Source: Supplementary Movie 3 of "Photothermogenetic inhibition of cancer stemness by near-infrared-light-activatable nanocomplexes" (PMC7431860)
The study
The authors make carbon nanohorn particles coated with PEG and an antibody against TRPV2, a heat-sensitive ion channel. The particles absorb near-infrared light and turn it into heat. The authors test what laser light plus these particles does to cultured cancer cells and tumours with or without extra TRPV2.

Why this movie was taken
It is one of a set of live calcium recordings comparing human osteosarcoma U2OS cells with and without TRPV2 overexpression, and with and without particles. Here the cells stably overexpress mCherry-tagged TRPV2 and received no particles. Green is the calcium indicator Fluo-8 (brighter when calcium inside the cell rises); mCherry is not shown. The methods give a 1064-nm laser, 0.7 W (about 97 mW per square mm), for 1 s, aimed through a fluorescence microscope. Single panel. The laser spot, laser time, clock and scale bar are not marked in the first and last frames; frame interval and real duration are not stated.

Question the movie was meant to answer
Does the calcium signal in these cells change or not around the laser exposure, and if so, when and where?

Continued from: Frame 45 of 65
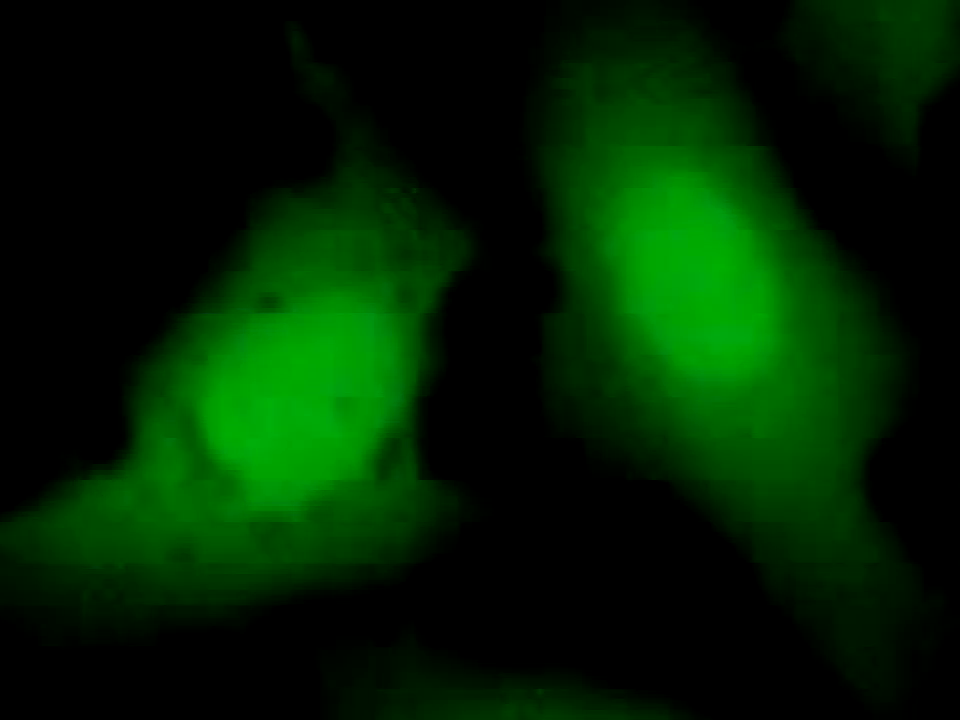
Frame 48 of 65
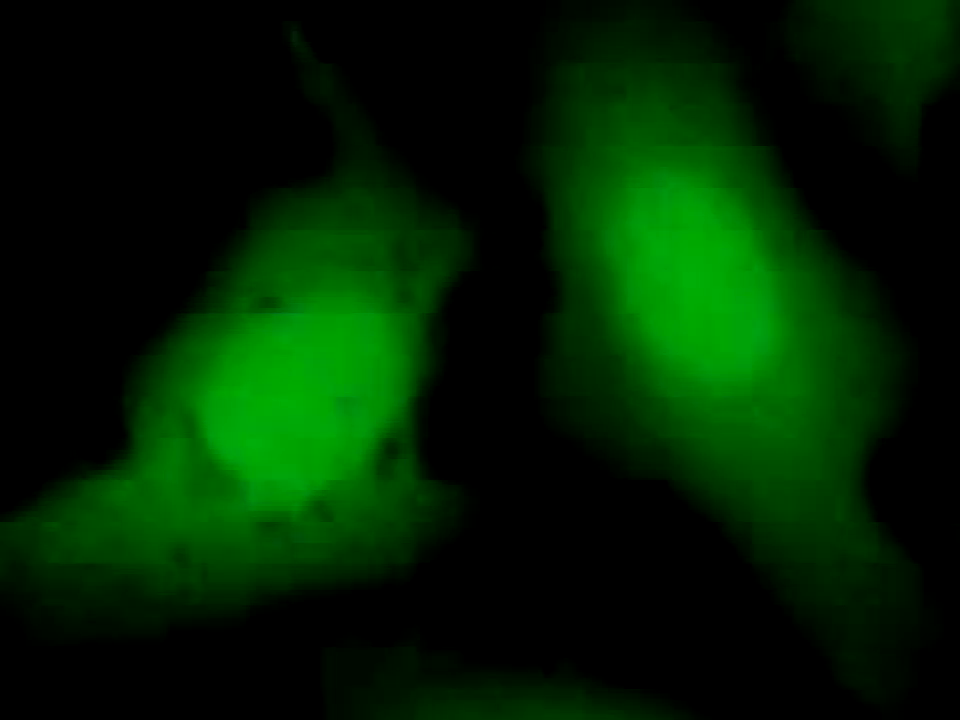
The cells reach the low point of the shared dimming. From frame 45 to 48, Fluo-8 stays about 2 to 2.5% below its start in the left cell, while the right cell slips to about 3.5% below in both nucleus and cytoplasm. No part of either cell brightens, including the left cell's lower cytoplasm, so there is no sign of calcium entering through TRPV2 or leaving the endoplasmic reticulum.

The nuclei offer a useful check on the cause. In many cells, a global calcium change passes through the nuclear pores and reaches the nucleus after a short delay. Here nucleus and cytoplasm have fallen almost together and by nearly the same fraction, as expected if the dye itself fluoresces less wherever it sits. That favours warming over a true fall in calcium, although heat can also speed the pumps, and a small real drop would look similar. The left cell's dye-excluding organelles just below the nucleus are clearer but remain in place, so its interior is not visibly disturbed.

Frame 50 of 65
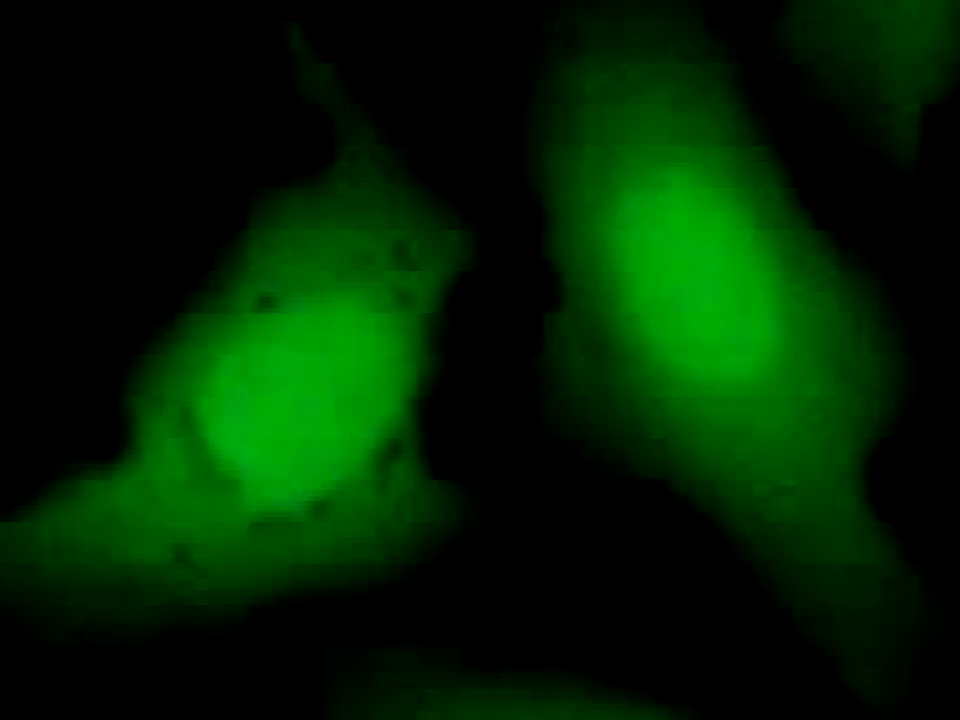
The cells begin to recover their brightness. Fluo-8 stays at its low point through frame 49 and at frame 50 steps up by about 1% in the right cell's nucleus and cytoplasm and in the left cell's cytoplasm, with a smaller rise in the left nucleus. The signal is returning toward its starting level rather than exceeding it, and it comes back across both main cells with no point of origin, so this is probably the dye brightening as it cools after the laser goes off, not calcium entering through TRPV2.

This gives the movie a likely clock. The dip has lasted about 22 frames, and in the companion recordings the dips also last roughly 22 to 26 frames, including those in cells pulsed repeatedly. If each is the stated 1-s pulse, one frame is about 0.04 s. On that reading the channels were warmed for about a second without a visible influx. Cooling now becomes the interesting moment, because in HeLa cells bursts of calcium release through IP3 receptors follow recooling (PMC9371657). The dye-excluding organelles around the left nucleus keep their places.

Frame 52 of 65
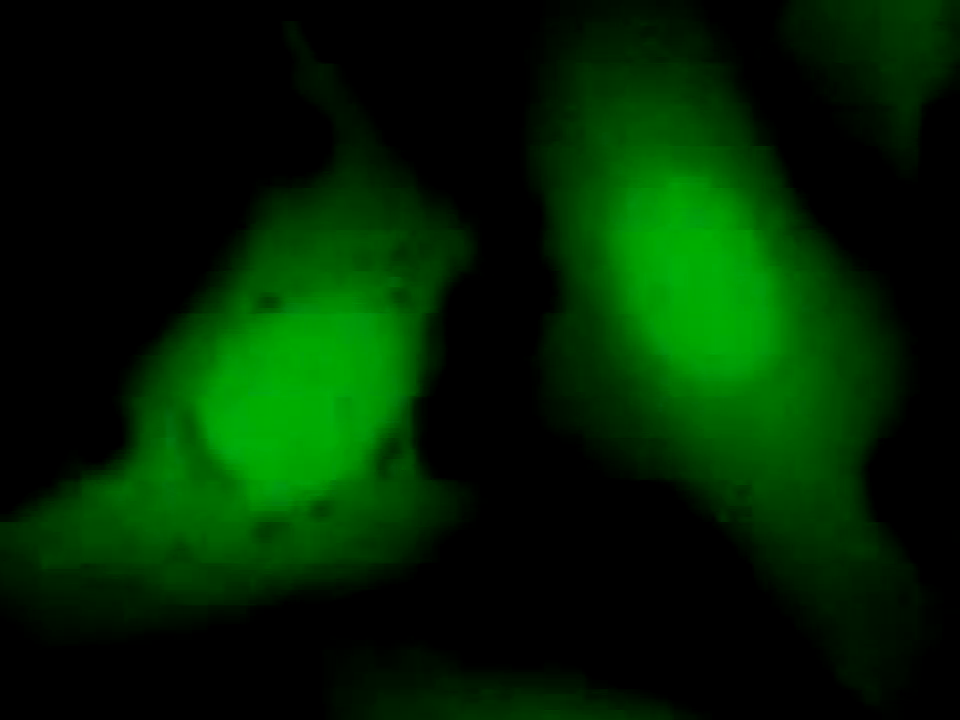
The cells regain most of their lost brightness. From frame 50 to 52, Fluo-8 climbs back to within about 0.5 to 1% of its start in the left cell and about 2% below it in the right cell, while the neighbours' edges lag. The rise spreads from no point and stops short of the starting level, so it reads as the dye recovering from warming, not as a calcium transient. A rebound through TRPV2 or a burst of release on cooling should carry the signal above its baseline, at least in one cell.

The speed also fits heat more easily than calcium handling. The left cell recovers most of the dip within three or four frames, probably under 0.2 s, while pumping away a large calcium load usually takes seconds. Fluo-8 is read at a single wavelength, so bleaching or dye export could hide a slow change, but neither can explain a reversible dip. The left cell's dye-excluding organelles vary in clarity without moving. A faint dark mark is visible in its nucleus and could be an out-of-focus nucleolus, though its straight edges suggest that compression contributes.

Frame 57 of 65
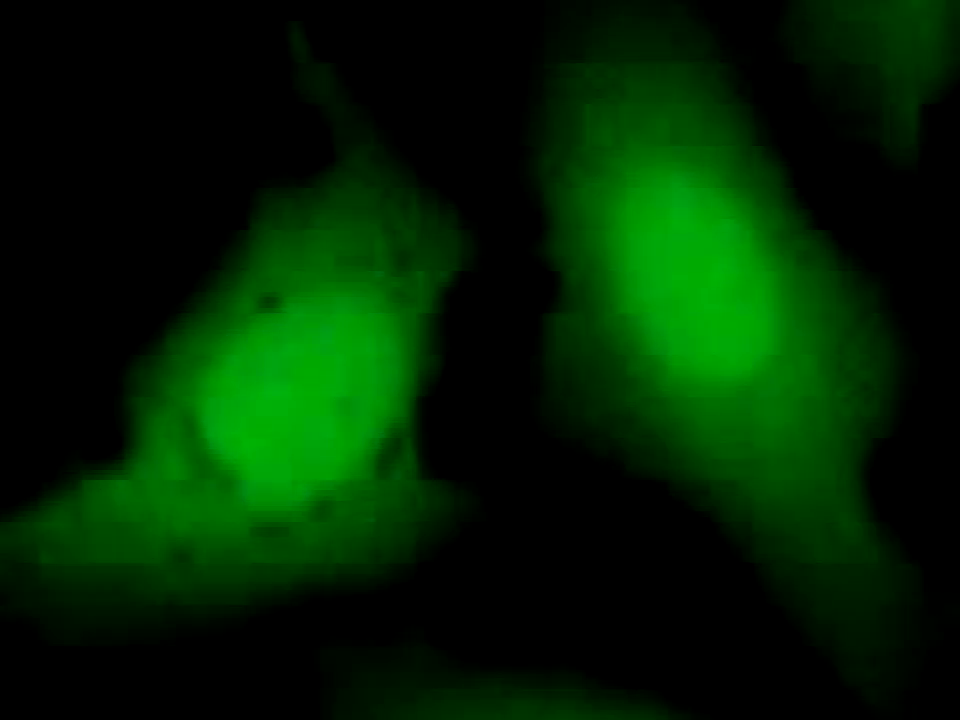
The cells settle close to their starting calcium signal. From frame 52 to 57, the left cell's Fluo-8 is back within about 1% of its start. The right cell remains 1.5 to 2% below, and the lower neighbour's edge is still several per cent down. Neither overshoots in a way that would suggest calcium entry or store release after cooling. Faint mottling in the right cell's nucleus and the cytoplasm beside it changes from frame to frame without spreading.

The stated power and intensity imply an illuminated area of about 7 square mm, roughly 3 mm across if circular. A beam that wide would warm all these cells together, which fits the shared dip and recovery. TRPV2 opening should then have lifted calcium in several cells at nearly the same time, and it did not. The slower return of the right cell and its neighbour could reflect slower cooling, a little bleaching or a slight shift of the field; a small lasting fall in calcium is possible but less likely.

The faint dark mark in the left nucleus stays at the same place, so a nucleolus that takes up less dye is plausible, though compression remains possible.

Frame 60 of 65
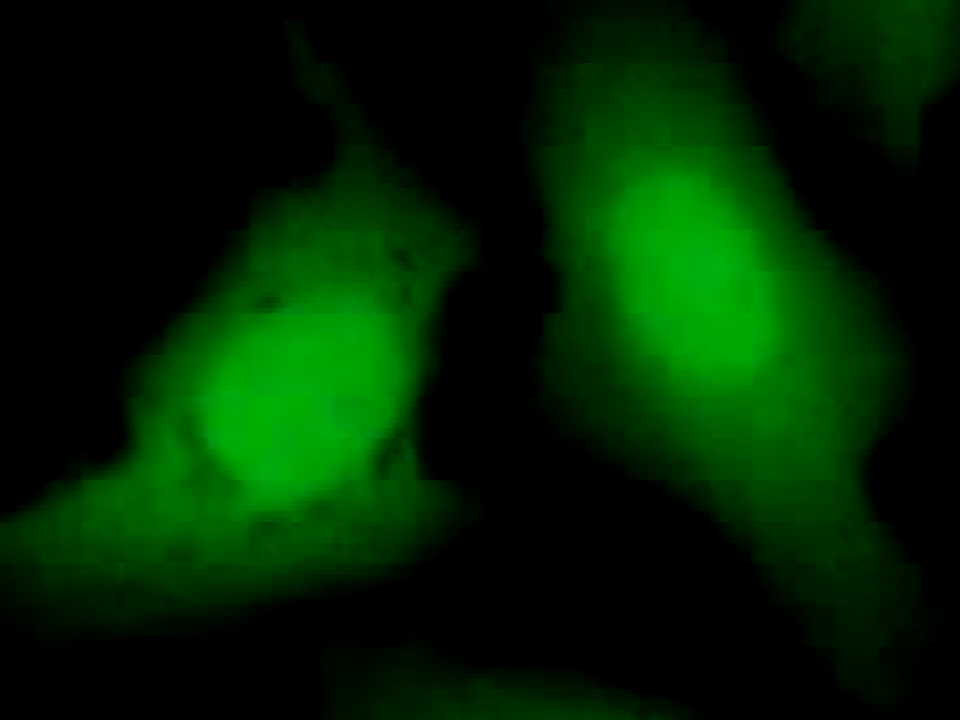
The cells keep calcium near its starting level after the probable pulse. From frame 57 to 60, Fluo-8 stays within about 0.5% of its start in the left cell and creeps up in the right cell to about 1 to 1.5% below, without passing baseline. The right nucleus changes slightly in edge sharpness and texture, but nothing brightens around it as calcium entry or store release would require. In the left cell, the dye-excluding organelles below the nucleus fade while those above stay distinct, again without a calcium change.

The movie has no positive control of its own, but a companion provides one. In TRPV2-overexpressing cells that did receive particles, Fluo-8 rises strongly in one cell, starting in a thin process and spreading through the cell body within about 25 frames, while an adjacent cell hardly changes. The same dye can therefore report a response in this cell line, and the present cells do not show it. Since not every cell responds even with particles, four cells are a small sample. A cannabinoid that opens human TRPV2 (PMC9722916) would show directly that the channels here conduct.

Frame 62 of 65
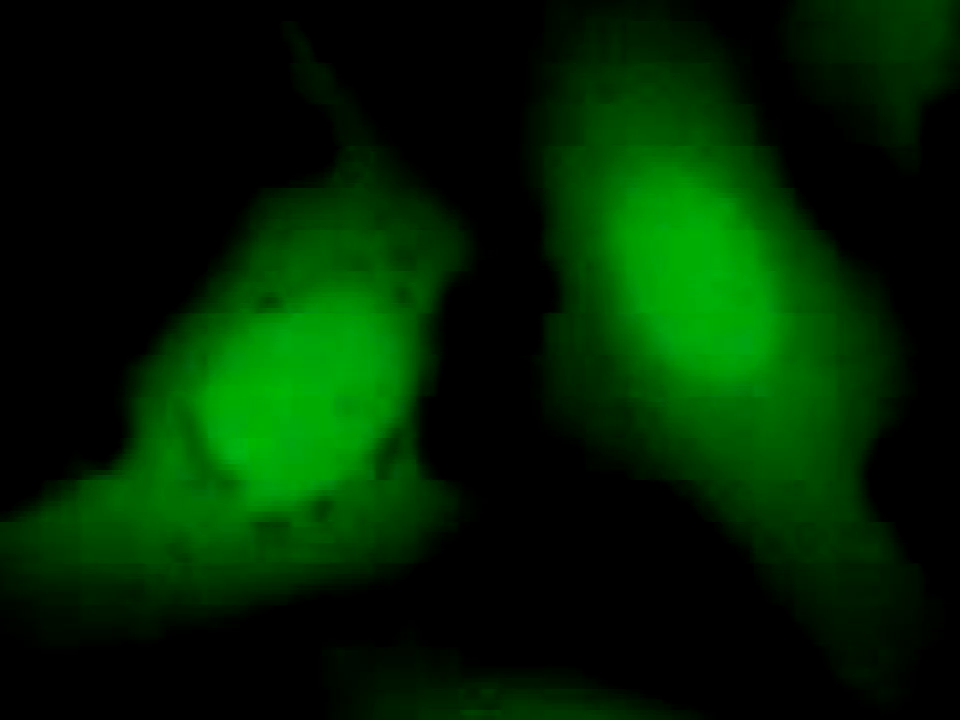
The cells still keep calcium near its starting level. From frame 60 to 62, Fluo-8 shows no overshoot in the nuclei, cytoplasm or processes of either main cell, or in their visible neighbours; the right cell continues to drift back and is now about 1% below its start. Its nucleus looks slightly more sharply bounded, but the cytoplasm around it does not brighten, as it should if calcium were arriving through TRPV2 or from the endoplasmic reticulum. The left cell's dye-excluding organelles below the nucleus are distinct again in the same places, so their fading at frame 60 was focus or compression, not loss of the organelles.

If the shared dip from frame 28 to 49 was the 1-s pulse, the cells have been watched for about a dozen frames after it, roughly half a second. That is long enough to exclude an influx that starts during heating, as in the companion cells with particles, but too short to exclude slower release as the cells cool. The laser time is inferred from the dye's behaviour, since the frames do not mark it.

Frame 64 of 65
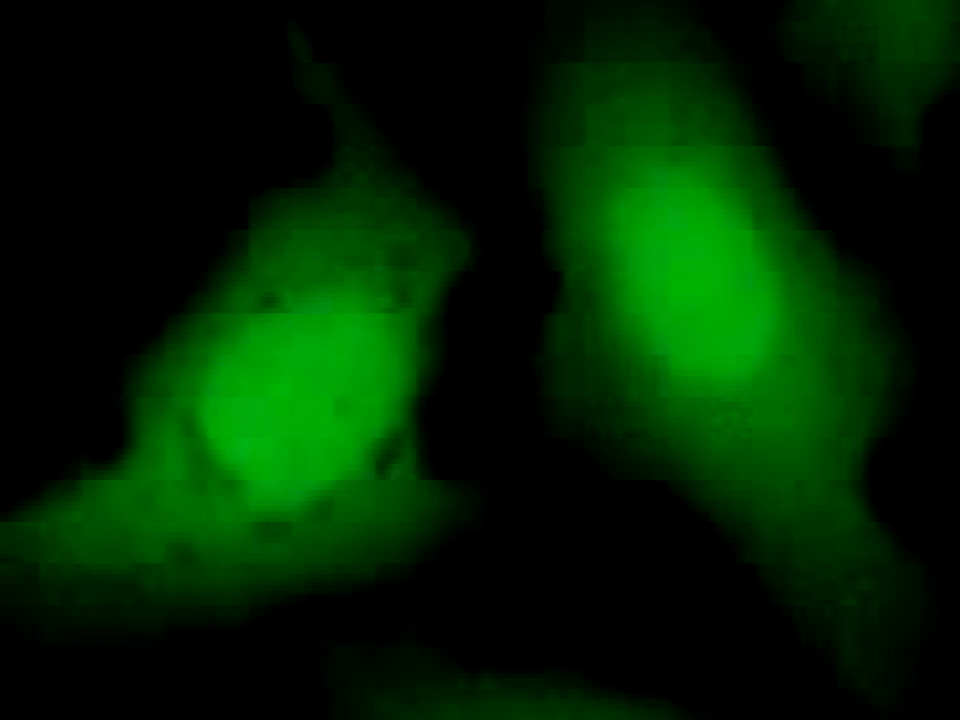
The cells end with calcium close to where it began. From frame 62 to 64, Fluo-8 in the left cell matches its starting level, the right cell is about 1 to 1.5% below, and the lower neighbour's edge is still about 5% below. No cell rises as a whole; small opposite changes along the left and right sides of the cells fit a slight sideways shift of the field. Fine texture shifts at frame 64 in several cells at once, with faint mottling below the right nucleus, but overall brightness does not rise with it, so recompression is likelier than a shared calcium response.

The cells' shape gives a second, weaker check. In many adherent cells, a large, lasting calcium rise activates myosin through calmodulin and myosin light-chain kinase, which can pull in processes and round the cell. Here the long processes stay extended and the outlines hold, without the swelling seen in the process of the responding companion cell that had particles. The pulse probably warmed these cells, as the earlier shared dip suggests, but without nanohorns it did not open enough TRPV2 for a visible influx; a small, very brief or delayed one remains possible.

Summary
U2OS cells keep cytosolic calcium low by pumping it out of the cell and into the endoplasmic reticulum. TRPV2 is a calcium-permeable cation channel, so wide opening should let calcium in and brighten Fluo-8. Rat TRPV2 needs more than 50 °C, and human TRPV2 expressed in other cells did not respond to heat up to 60 °C (PMC11403965).

The cells never brighten above their starting level as a whole. Fluo-8 is steady to about frame 27, then dims together in both main cells and the visible parts of two neighbours. It lies about 2 to 3% below its start in the main cells from roughly frame 33 to 49, and recovers from frame 50. The left cell is back near its start by frame 53; the right cell ends about 1% below and the lower neighbour's edge about 5% below. A similar dip occurs in companion cells without extra TRPV2 or particles, so it probably reports dye warming by the laser, not TRPV2 activity. Processes stayed extended and outlines held.

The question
The calcium signal shows no rise in any cell or region. The only clear change is a small, shared, reversible dimming from frame 28 to 49, which probably marks the laser exposure. Its length, about 22 frames, matches the roughly 22 to 26 frames of the companion dips. If it is the stated 1-s pulse, one frame is about 0.04 s.

On that reading, the pulse alone did not open enough TRPV2 for a visible calcium influx, during heating or in the roughly 0.6 s recorded afterwards. In the companion recording of the same cell line with particles, Fluo-8 rises strongly in one cell, starting in a thin process, so the dye can report a response. The conclusion has limits: the laser time is inferred, few cells are seen, surface TRPV2 is not shown, and a small, masked or delayed rise would be missed.

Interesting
First, the shared dip may act as a built-in thermometer and laser marker. I am fairly confident that the laser causes it, because the companions show similar dips, and less sure that it is dye warming alone, since faster calcium pumping or a slight focus shift could contribute. Its size may mean more warming than my 0.3 °C estimate for water. A calcium-insensitive dye in the same cells, or a temperature calibration of Fluo-8, would decide.

Second, the right cell and lower neighbour recover less than the left cell. Slow cooling, bleaching or a slight shift of the field are likelier than lasting lower calcium. A longer recording with a ratiometric dye would separate these, and would also test for calcium release on cooling, as seen in HeLa cells (PMC9371657).

Third, the left cell has several dye-excluding organelles around its nucleus and the right cell shows few. They recur in the same places, so they are probably real; they may be vacuoles, lysosomes or lipid droplets, though a focus difference could explain the contrast between cells. A faint dark mark also recurs in the left nucleus, perhaps a nucleolus, with low to moderate confidence because of compression. LysoTracker, a lipid dye, mCherry and a nucleolar marker would test these.

